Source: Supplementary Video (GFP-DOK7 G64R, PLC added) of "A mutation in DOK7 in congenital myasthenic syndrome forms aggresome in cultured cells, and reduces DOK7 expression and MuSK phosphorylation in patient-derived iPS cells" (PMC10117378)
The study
DOK7 is a muscle protein that helps activate the kinase MuSK, so that acetylcholine receptors cluster at the nerve-muscle junction. The authors study two DOK7 mutations from one patient. One of them, p.G64R, changes a glycine to arginine in the pleckstrin homology domain. They test its effects in transfected cell lines and in patient-derived iPS cells.

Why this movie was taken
C2C12 mouse myoblasts were transfected with p.G64R-DOK7 fused to EGFP, so green shows where the mutant protein is. PLC buffer, a lysis buffer the authors use to extract detergent-soluble proteins, is added to the cells. A companion movie shows wild-type DOK7-EGFP given the same treatment. Single fluorescence view; no other marker is stated. No clock or scale bar is visible in the frames supplied, and the frame interval, scale and moment of buffer addition are not given.

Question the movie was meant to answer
What happens to the green DOK7 signal in different parts of the cell when lysis buffer is added?

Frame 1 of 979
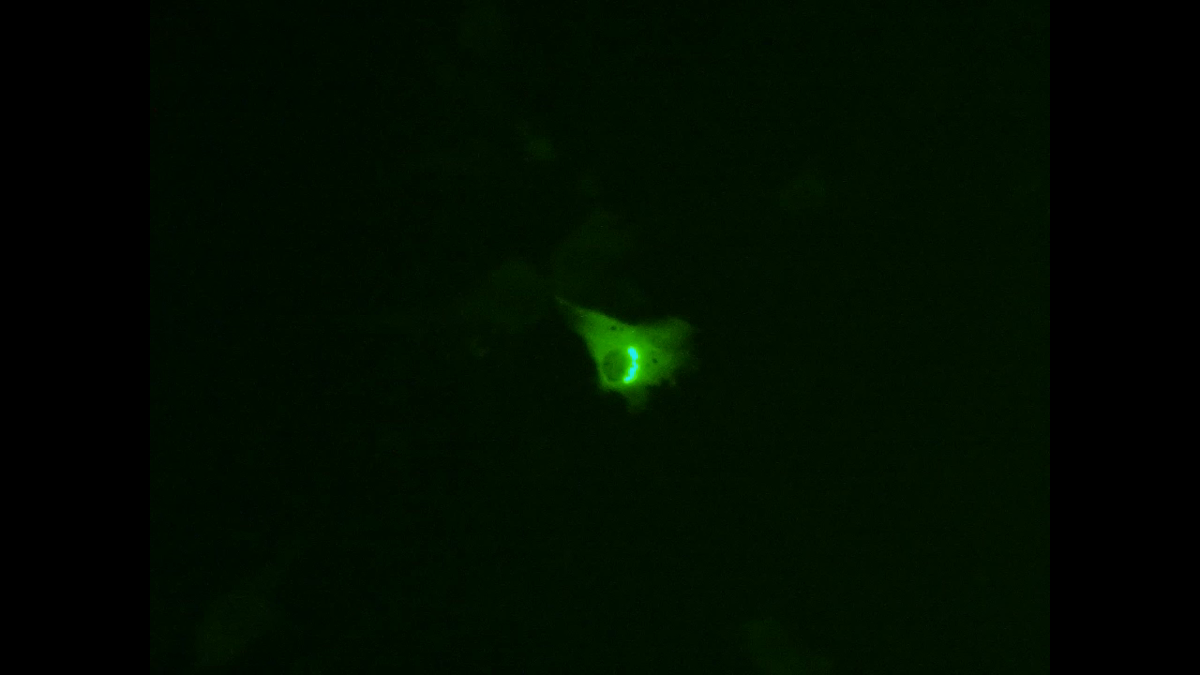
This transfected C2C12 myoblast holds mutant DOK7-EGFP in two pools: one spread through the cytoplasm, the other packed into a lumpy crescent hugging one side of the nucleus. In muscle, DOK7 normally works beneath the plasma membrane. Its pleckstrin homology domain binds membrane phosphoinositides and helps it dimerise, while its phosphotyrosine-binding domain docks on MuSK; the DOK7 dimer brings MuSK kinases together, and their signalling gathers acetylcholine receptors at the synapse. G64R puts a bulky, charged arginine into the first of these domains, so misfolding or poor membrane binding is plausible.

The cell still looks intact: the diffuse pool fills the body and tapering process, with no obvious rim at the cell edge, and there is no sign yet of lysis. The nucleus and a few small vacuole-like spots largely exclude the protein. The crescent could be an aggresome-like deposit or protein held at the Golgi region; shape alone cannot decide, and its display appears saturated, so small early losses there could be missed.

Detergent will test these pools. Once membranes are permeable, freely soluble DOK7 should escape, while protein that is aggregated or tightly anchored should stay behind. Neighbouring cells are barely visible, probably because they express little or no construct.

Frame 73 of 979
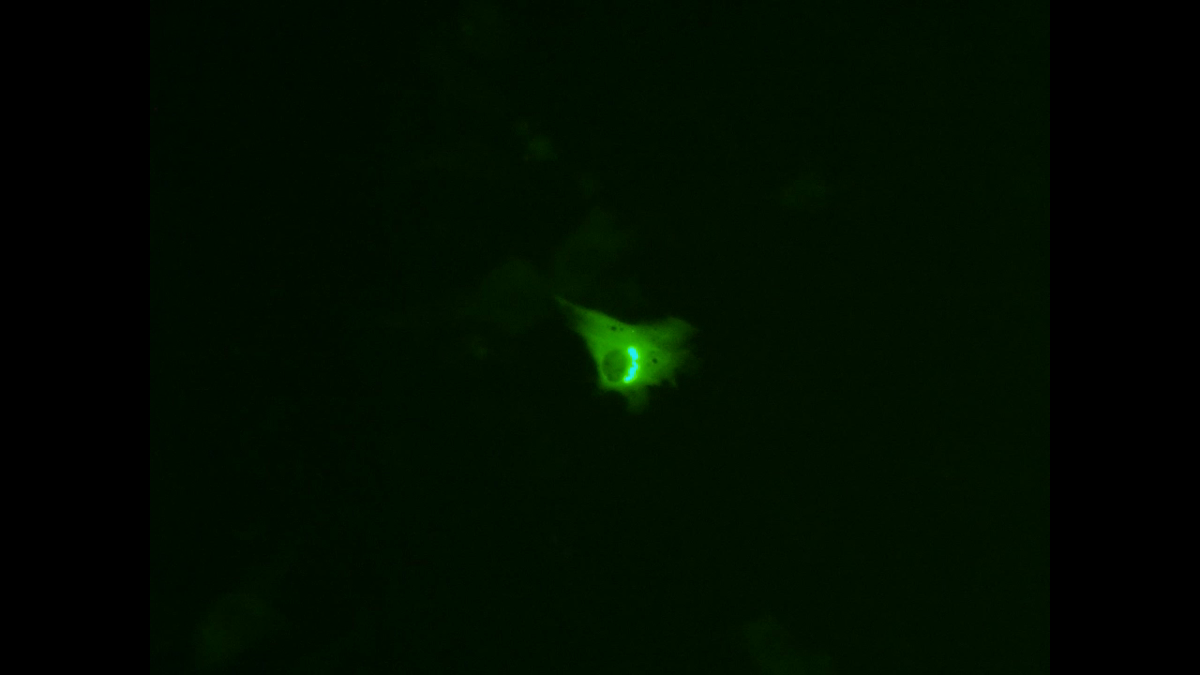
The myoblast is still holding both pools of mutant DOK7-EGFP, with no sign that its plasma membrane has been breached. The diffuse protein still fills the body and the tapering process, the nucleus and small vacuole-like spots still exclude most of it, and the cell edge has neither retracted nor blebbed. Either the buffer has not reached this cell or it has not yet permeabilised it; the frames cannot say which.

The crescent beside the nucleus keeps its lumpy outline and position, so it is stable over this interval. That fits either a compact deposit or protein held at a perinuclear organelle, and molecules could still be exchanging with the cytoplasm unseen, because a steady total hides turnover. The steady cytoplasmic signal also argues against much photobleaching so far, which gives a useful baseline: a sudden later drop would more likely mean protein escaping.

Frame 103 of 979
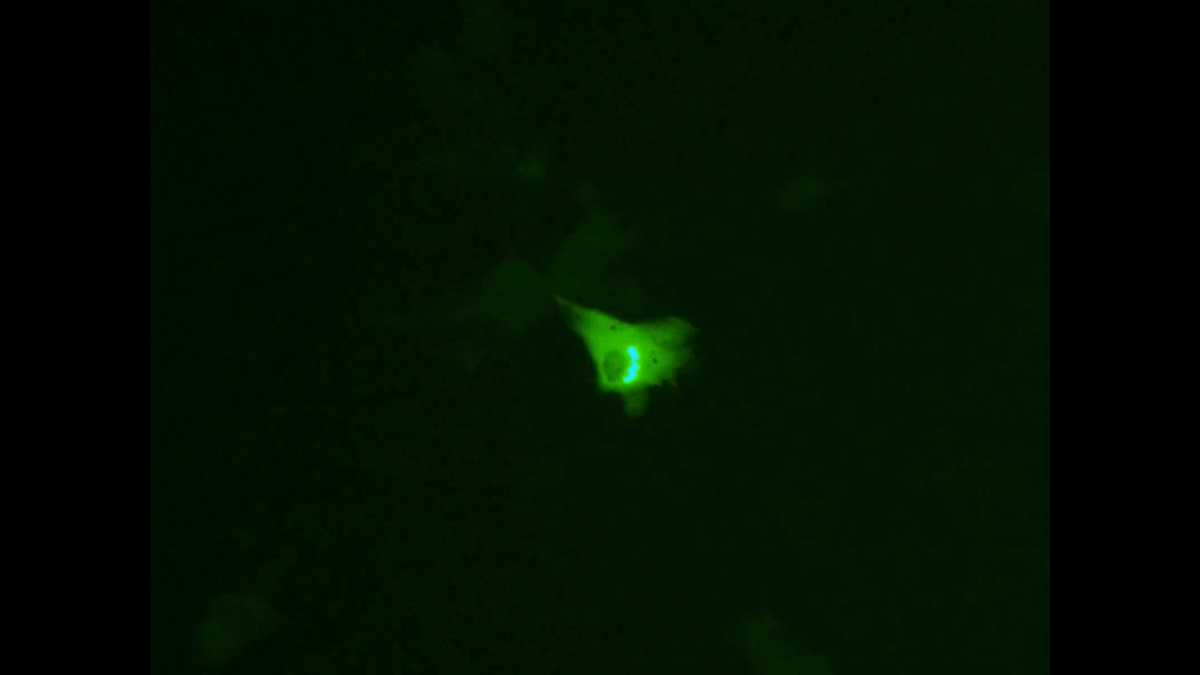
The myoblast still keeps both pools of mutant DOK7-EGFP, but its edge may be giving a first hint of stress. The faint lobe beneath the nucleus ends the interval slightly longer, with a smoother, rounder tip, and it brightens more than the rest of the cell does. That would fit a bleb, where cytosol pushes out a patch of membrane that has come loose from the actin cortex, perhaps as detergent or an osmotic change weakens it. The change appears only at the end, so ordinary protrusion remains possible.

The diffuse protein has not drained out. Cytoplasm, nucleus, crescent and neighbours all look brighter, but the empty medium brightens in the same abrupt steps and by a similar proportion, so this is a display or compression change and not swelling, new synthesis or protein entering the nucleus. The nucleus remains darker than the cytoplasm. The crescent keeps its shape and place, but its solubility is still untested without clear permeabilisation.

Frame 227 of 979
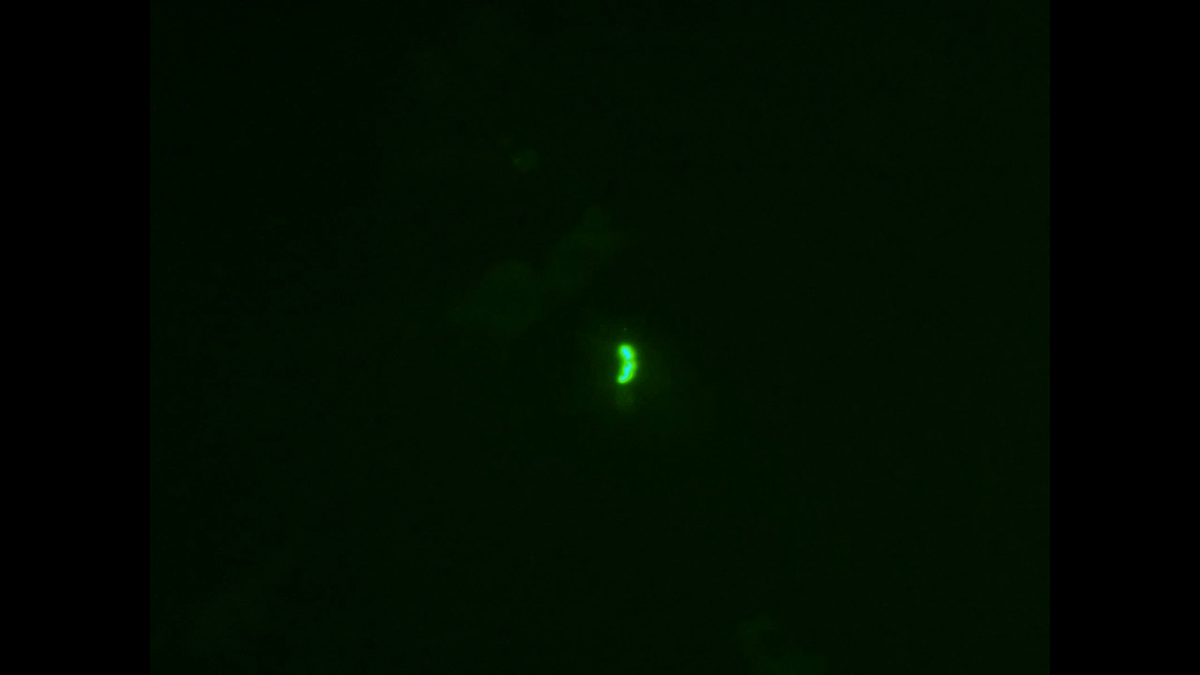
The buffer has now permeabilised the myoblast, and the two pools of mutant DOK7-EGFP part ways. From about frame 109 the diffuse protein goes first from the tapering process and thin edges, then from around the nucleus, and most has left by about frame 155. A faint plume forms outside the cell, stretches over the nearest neighbours and then clears, as expected for soluble protein carried off by moving medium; a weaker glow later remains on the opposite side. A more distant dim neighbour also fades almost to nothing, so it probably held a little extractable signal and was permeabilised too. Bleaching or lost focus would not spare the crescent so selectively.

The crescent keeps its curved form, so its DOK7 resists extraction. Detergent should dissolve Golgi membranes, which now favours an aggregate or cytoskeleton-anchored deposit over protein merely held in membrane. As the cytosol empties, the crescent slides toward the nucleus by about a sixth of its length, and the lobe shifts the same way, while neighbouring cells do not move. The remnant was therefore probably carried by a settling or contracting scaffold. The crescent's saturated core has narrowed, perhaps through slow loss, bleaching or less overlying cytoplasmic signal, so full retention is unproven. Whether G64R causes this resistance needs the wild-type movie.

The lobe still holds faint signal after the cytosol drained, which weakens my simple bleb reading; it may be a sealed or poorly extracted remnant.

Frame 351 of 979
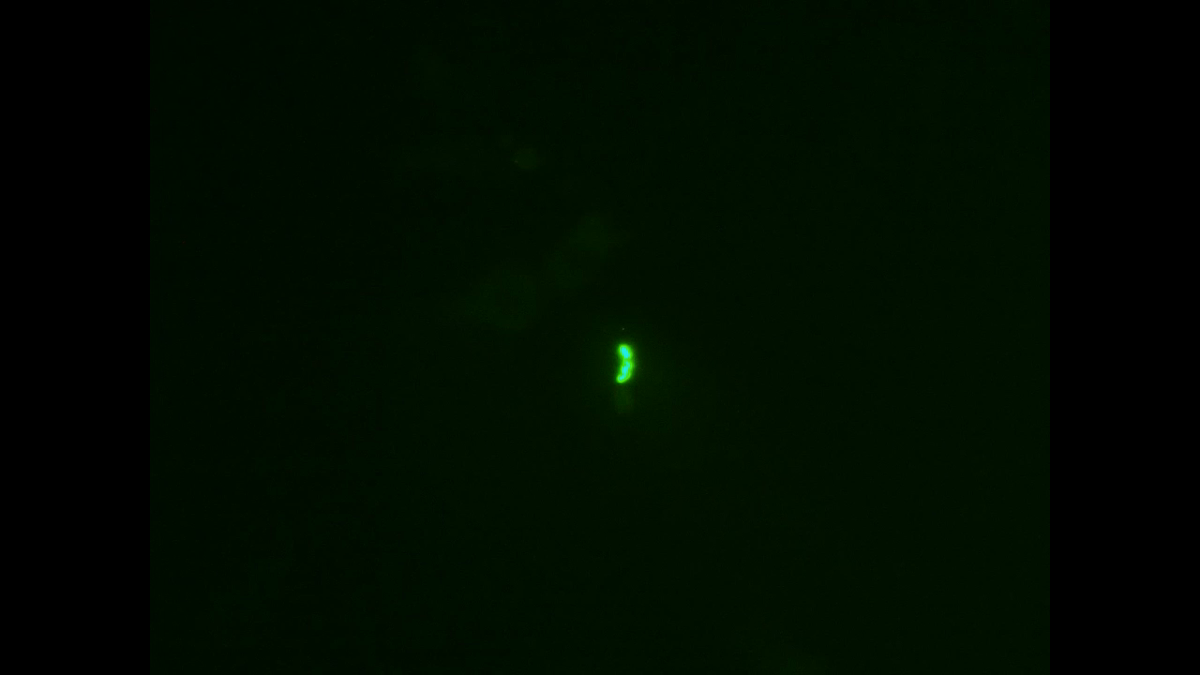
The myoblast has entered a slow phase: its easily extracted DOK7-EGFP is already gone, and what remains barely yields to the buffer. The crescent persists throughout with the same curved form and no fragments breaking away, even though detergent has had much longer to act. This strengthens the case for a dense aggregate or a cytoskeleton-anchored deposit, since protein simply dissolved in cytosol would have followed the first pool out.

The crescent does look slightly slimmer, and the notches between its lumps are clearer. It may be several packed clumps, with loosely held protein slowly leaving their surfaces, but fading haze, bleaching or a small focus change would also sharpen them. Its clipped brightness prevents any estimate of the fraction lost.

The faint lobe below the crescent also lingers, which favours a poorly extracted remnant over a still-draining bleb. The dim neighbouring cells fade only slightly, so their weak signal may be mostly autofluorescence or retained protein.

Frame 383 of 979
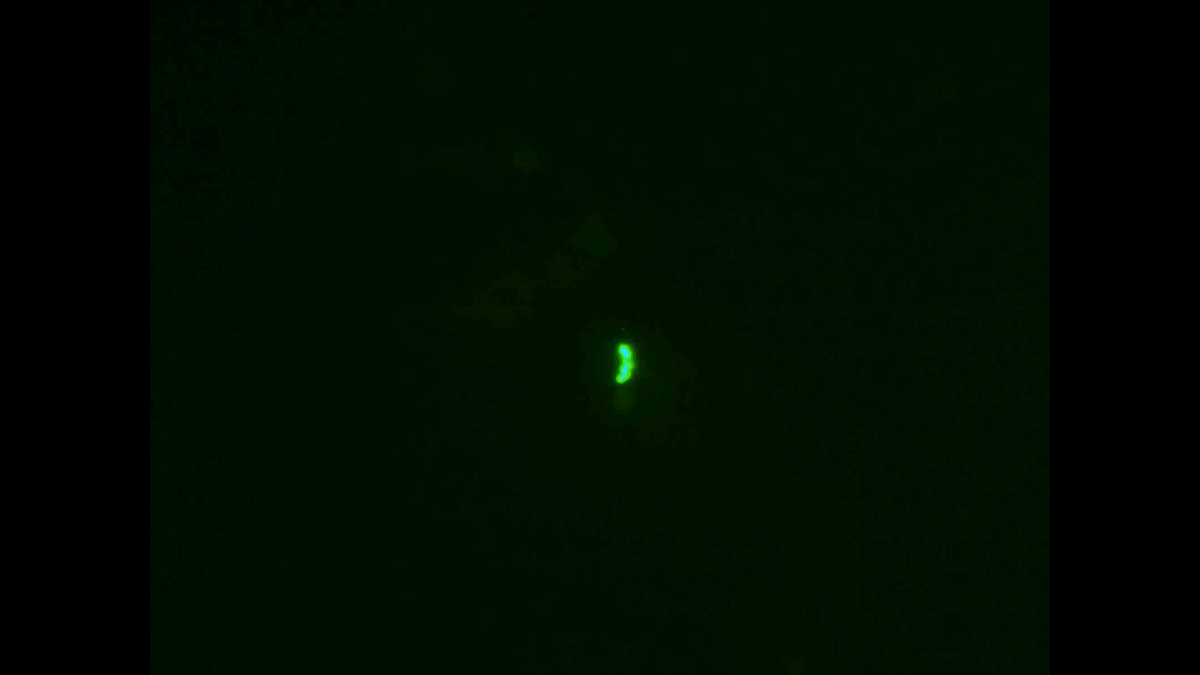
The extracted myoblast barely changes over this short interval: the perinuclear crescent of DOK7-EGFP stays put in the continued presence of buffer, with the same lumps, curve and length. Its unclipped outline goes on slimming, but only by about three percent. Slow release of loosely held protein from its surface, bleaching or a fading out-of-focus haze would each do this, and the clipped core could hide a further small decline. A nearly steady residue is what a tightly packed aggregate or cytoskeleton-anchored deposit would give once the freely diffusing protein has gone, but the frames cannot separate those two.

The faint lobe beside the crescent persists, and the dim neighbouring cells remain just visible. The blocky patches around the crescent come and go with video compression, so they are not evidence of a burst of DOK7 newly leaking from the deposit.

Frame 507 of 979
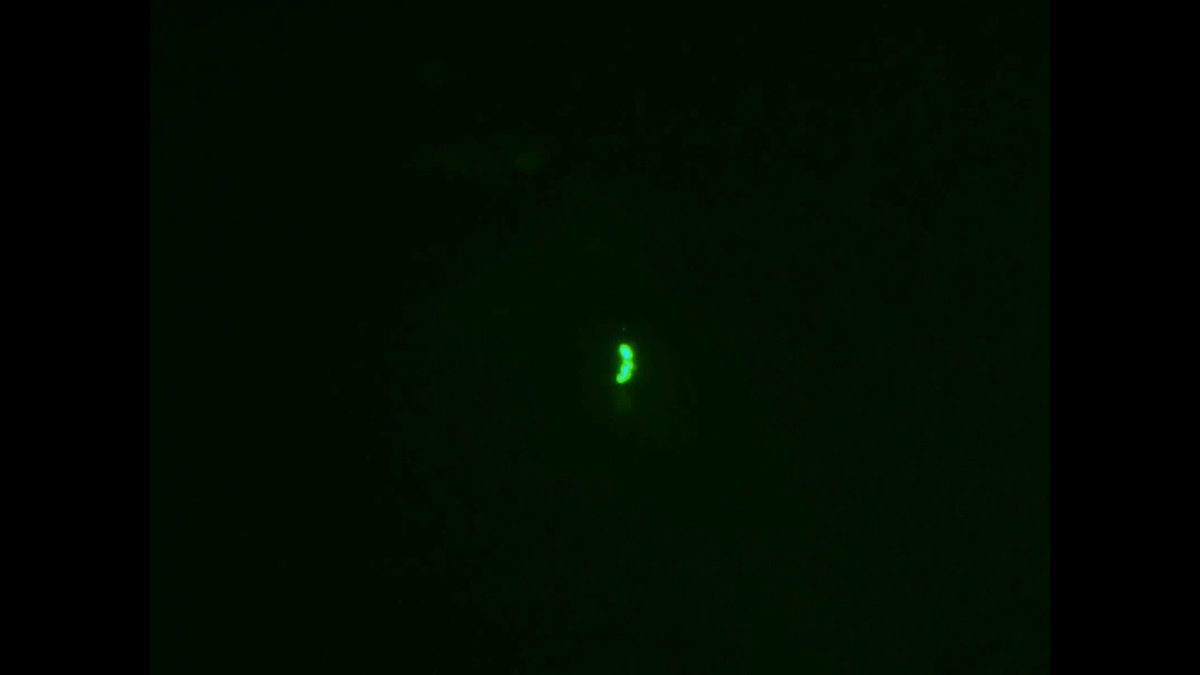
The extracted myoblast still keeps its perinuclear DOK7-EGFP deposit in place, and the resistant pool changes very little. The crescent holds the same length, curve and position, with no fragments leaving and only a few percent further loss of unclipped signal, so its proteins must be held together or to a detergent-resistant scaffold such as the cytoskeleton. The saturated core now narrows more clearly between the upper and lower lumps, which supports several packed clumps joined by a thinner bridge. Slow loss from that bridge is possible, but mild bleaching or a slight focus change would look much the same.

The nearest dim neighbours behave differently. Their weak signal sinks steadily almost into the background, while a more distant cell remains faintly visible. Because the decline is gradual and the crescent loses so little meanwhile, it could be slow extraction of protein left in those cells; bleaching or a focus shift is also possible. The faint lobe beside the crescent does not share this decline clearly, so it still behaves as a poorly extracted remnant.

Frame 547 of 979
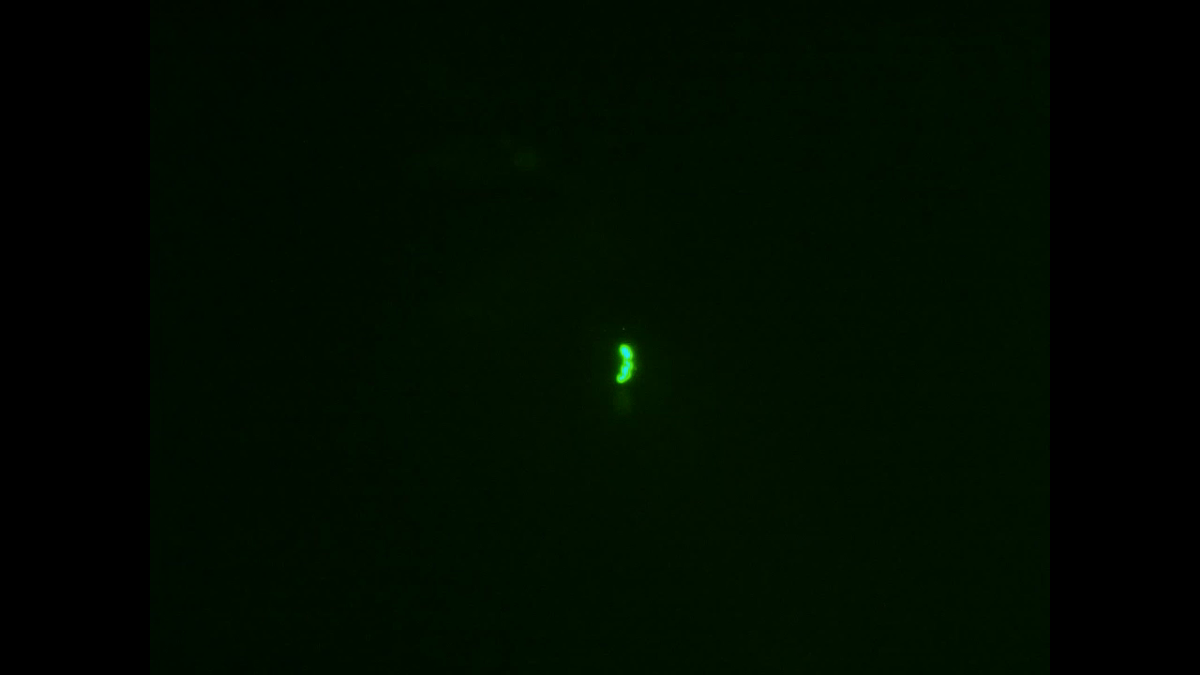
The extracted myoblast did not visibly change: its perinuclear DOK7-EGFP deposit keeps the same curve, lumps and place, and the narrow bridge between its upper and lower clumps neither thins further nor breaks. If detergent were steadily eroding the deposit, that bridge should be among the first parts to give way, so its persistence suggests the clumps are firmly joined or share one resistant scaffold. A slow loss inside the clipped core could still go unseen.

The faint lobe beside the crescent also persists, and the more distant neighbour remains just detectable; their brightness varies between moments with compression, without a trend. A tiny spot just beyond the crescent's upper end stays fixed too. A matching spot was already there in the intact cell, before the cytoplasm drained, so it is probably a small separate deposit that also resists the buffer and not a fragment shed by the crescent. The remaining signal is close to a plateau, though very slow dissolution or weakened buffer could also look like this.

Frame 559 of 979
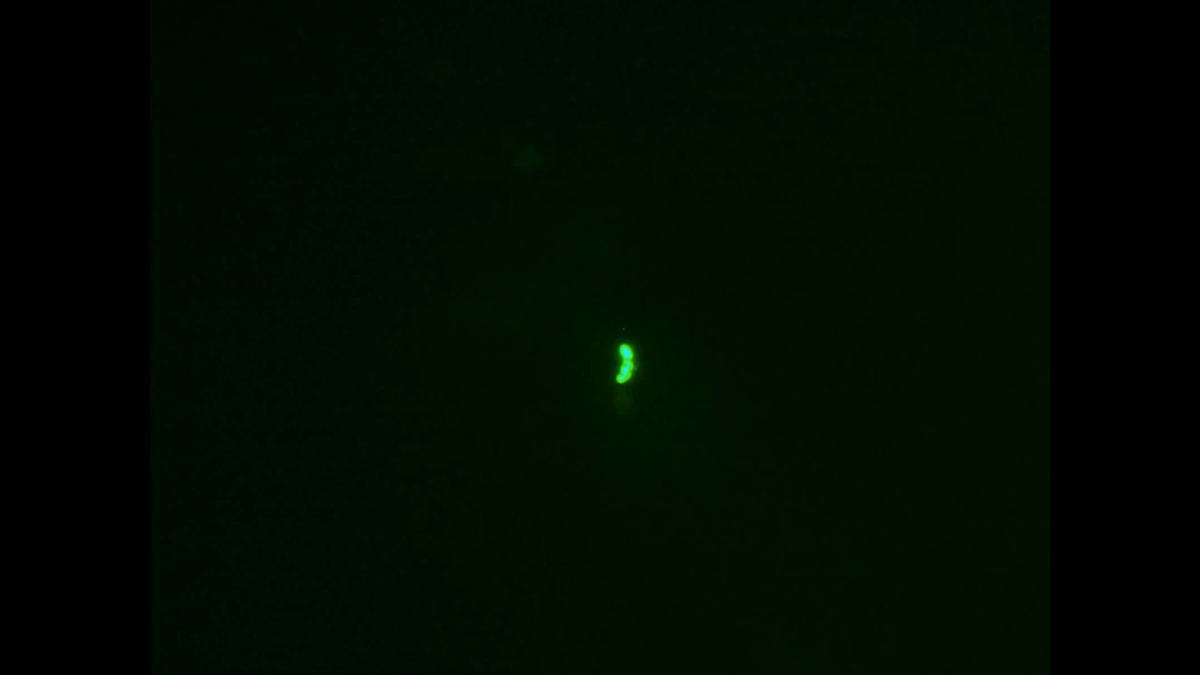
The extracted myoblast did not visibly change over this brief interval: its DOK7-EGFP deposit keeps the same curve, clumps and narrow bridge, and no piece detaches. The faint lobe beside it and the distant neighbour also remain, varying no more than the image's own flicker.

This adds little new evidence for resistance, because so short a wait could miss slow dissolution, and the clipped core could hide such loss. It is still consistent with DOK7 molecules held in a dense aggregate or on a detergent-resistant scaffold, rather than a reservoir that is still draining quickly.

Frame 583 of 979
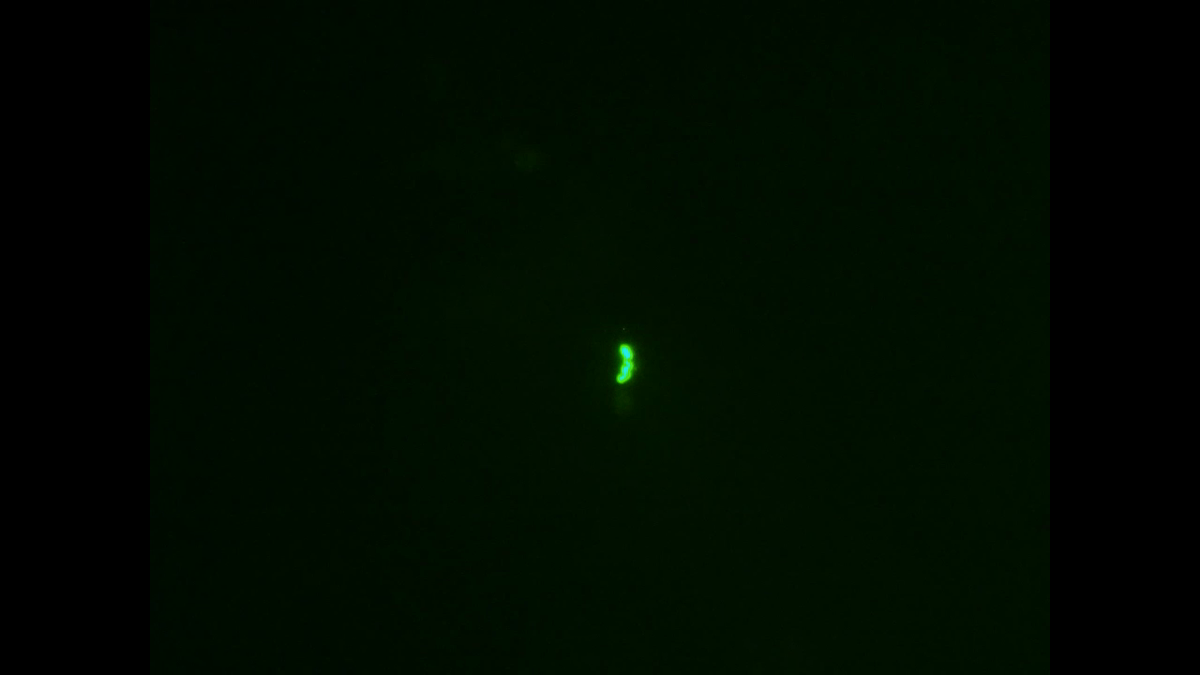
The extracted myoblast did not visibly change: its remaining DOK7-EGFP deposit keeps the same length, curve and lumps, and the bridge between its clumps stays unbroken. The faint lobe beside it looks slightly clearer at the end, but the difference is within the image's flicker, so it does not show protein moving there from the crescent. The distant neighbour also varies without a trend.

The deposit also holds its position and orientation, and the tiny spot beyond its upper end keeps the same distance from it. Since the soluble cytoplasm has drained, something insoluble probably still holds both in place, such as cytoskeleton around the nucleus or cell remnants stuck to the dish. That anchoring would not rule out an aggregate, because aggregated protein can be caged by filaments; a heavy deposit in still fluid might also simply stay put.

